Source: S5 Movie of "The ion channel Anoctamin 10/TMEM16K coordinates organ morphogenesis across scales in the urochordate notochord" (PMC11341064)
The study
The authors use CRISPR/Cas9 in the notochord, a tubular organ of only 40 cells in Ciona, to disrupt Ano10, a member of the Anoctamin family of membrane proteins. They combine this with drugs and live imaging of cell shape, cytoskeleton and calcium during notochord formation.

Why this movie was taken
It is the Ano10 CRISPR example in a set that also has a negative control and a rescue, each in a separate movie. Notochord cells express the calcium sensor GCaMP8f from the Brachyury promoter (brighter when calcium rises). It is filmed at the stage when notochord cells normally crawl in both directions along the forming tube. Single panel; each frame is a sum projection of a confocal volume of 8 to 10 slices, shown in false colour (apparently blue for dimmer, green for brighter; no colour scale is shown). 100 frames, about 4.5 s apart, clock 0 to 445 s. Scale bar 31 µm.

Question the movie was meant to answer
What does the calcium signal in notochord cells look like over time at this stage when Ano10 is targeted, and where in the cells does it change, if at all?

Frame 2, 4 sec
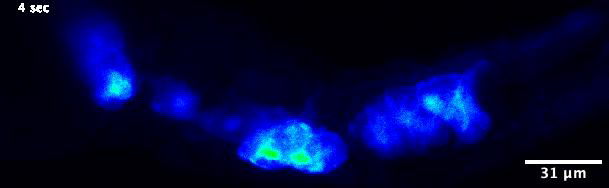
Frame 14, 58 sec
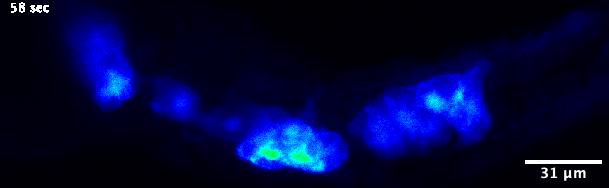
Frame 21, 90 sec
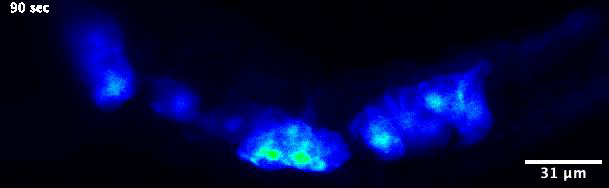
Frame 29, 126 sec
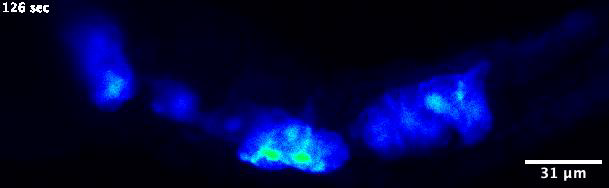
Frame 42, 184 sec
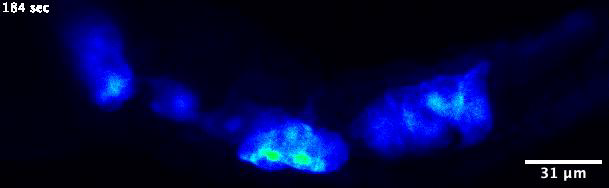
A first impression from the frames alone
One cell fires a slow, two-step calcium transient that stops at its own border. Seen: GCaMP8f is at baseline at 85 s and high by 90 s. It drops to 99 s, partly recovers at 103 s, and is near rest by 121-126 s. The rise fills much of the cell and is strongest in a compact, possibly nuclear region. Adjoining cells stay steady, and the firing cell does not visibly move. Known: GCaMP8f releases calcium much faster than this decay. Inference: calcium itself clears slowly or is released again. This may be an unedited cell behaving normally, or a targeted cell with altered ER release or refilling. In the control movie, per the notes, transients lasted about 7-11 s at half height, against about 20 s here. One event cannot establish slower clearance.

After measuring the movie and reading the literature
One mutant notochord cell's long, double-humped calcium pulse
In a sea-squirt embryo edited for Ano10, one notochord cell gave a calcium pulse about 23 seconds long with a second hump, longer than any counted in the control movie, and its quick end suggests calcium kept arriving rather than being removed slowly, but a single pulse cannot tie this to the gene.

What could not be tested comes first. This is one pulse in one cell of unknown genotype, and the source of its calcium is not visible. The paper's S4 Fig gives 39% cleavage and 4 of 10 clones mutated, so the cell may well be unedited.

The reader's description holds. At 90 s one cell at the edge of a misshapen group brightens by about half within one frame, falls to 58% of peak by 99 s, climbs to 74% at 103 s, and is gone by 126 s. Half-width is 23-24 s. The re-rise is 14-23 times the noise and appears in 4 of 4 quadrants of the cell. Neighbours stay steady apart from a halo of a few micrometres that fits blur, though a faint 1.7-3% rise further off cannot be excluded. The rest of the group moves no more than 0.1 pixel over frames 18-25.

Does calcium leave slowly? Not by removal alone: removal cannot make the signal rise again. The last step also falls with a time constant of 1.5-4.8 s, depending on the baseline, against 2.1-6.0 s for control events sampled equally coarsely. Against this reading, that value rests on a single step, and the earlier steps are slow, 9-25 s. The safest statement is that calcium supply lasted for some 25 s and then stopped. Release from stores and entry from outside cannot be told apart.

Is it a mark of Ano10 loss? In the control movie 0 of 26 pulses reach 18 s or re-rise, 0 of 23 re-rise at matched sampling, and the same measurement finds 44 of 48 injected copies of this pulse. So the control movie does not contain it. The rescue movie has two shouldered pulses, but these are shorter, 12-14 s, with no clear second rise; at coarser sampling their fastest falls become 3.7 and 7.9 s. One event against one control embryo cannot separate gene, embryo and chance.

The paper reports fewer and smaller pulses and, in the passages read, says nothing of shape. Its Fig 7K nevertheless draws at least two double-humped CRISPR traces, one at about 100-115 s that may be this cell, not proven. Broad humps are also visible in the control and rescue panels. A reviewer saw no big difference in duration with an older sensor.

Verdict: the pulse is real and pulses like it are already drawn in the paper. Only the measurement is added. Half-widths of all deposited traces, by genotype and embryo, would settle it; equal distributions in control and CRISPR would close the matter.

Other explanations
1. Slow removal of calcium because Ano10 is lost (about 7%). For: early steps 9-25 s. Against: re-rise; last step 1.5-4.8 s. 2. Ano10 loss lengthens release or entry (about 15%; a cause behind the best explanation, so not exclusive of it). For: 1 of 1 fully recorded, clean whole-cell transient in S5 is long, 0 of 26 in control; Fig 7K shows at least two double-humped CRISPR traces among few peaks. Against: n=1; S4 Fig gives only 39% cleavage and 4 of 10 clones mutated, so the cell may be unedited; two shouldered rescue events; broad humps by eye in Fig 7J and 7L. 3. Two closely spaced transients, or a re-entering wave: a form of the best explanation, not separable at 4.5 s. 4. Focus, motion, light change or splice (under 3%): neighbours steady, shift no more than 0.1 px, quadrants agree. 5. Sampling (about 3%): control events at 4.5 s never give a re-rise (0 of 23). 6. Difference of embryo shape or stage rather than gene: untested.

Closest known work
Nearest: PMC11341064 (opened by passages): same embryo type and sensor; Fig 7K draws double-humped CRISPR transients without comment, 7S,T count and size them. Left as new: only the measured half-width, re-rise and terminal fall of one event. PMC7253181 (opened in passages): in cultured cells IP3 signals begin with punctate release and are sustained by a diffuse mode; 80-20% fall 6 s with agonist, 20 s with slowly degraded IP3. Same: fall time set by lasting release. Differs: cell type, no gene loss, no double hump claimed. PMC10126014 (opened in passages): ANO10 review linking ANO10 to calcium signalling; no transient kinetics in passages read. Searches gave no other paper on notochord calcium pulse shape in titles and openings.

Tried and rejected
Splice, saturation, movement, global light change. Sampling as cause of length or re-rise: a first decimation gave three control values above 18 s, traced to two missed peaks and one two-event merge, and the re-run aligned on the peak gave 0 of 23 re-rises. Display scaling (gamma 0.6-1.6). My earlier statement that this is a variant of ordinary control transients: dropped, since 0 of 26 control events match and the detector finds 44 of 48 injected copies. The claim that the signal 'stops at its own border': only blur-range spill seen, a distant 1.7-3% rise not excluded; many control events also look single-celled by eye, not counted. Automatic detections that are drift or moving cells (main frame 11, rescue frame 91) not used.

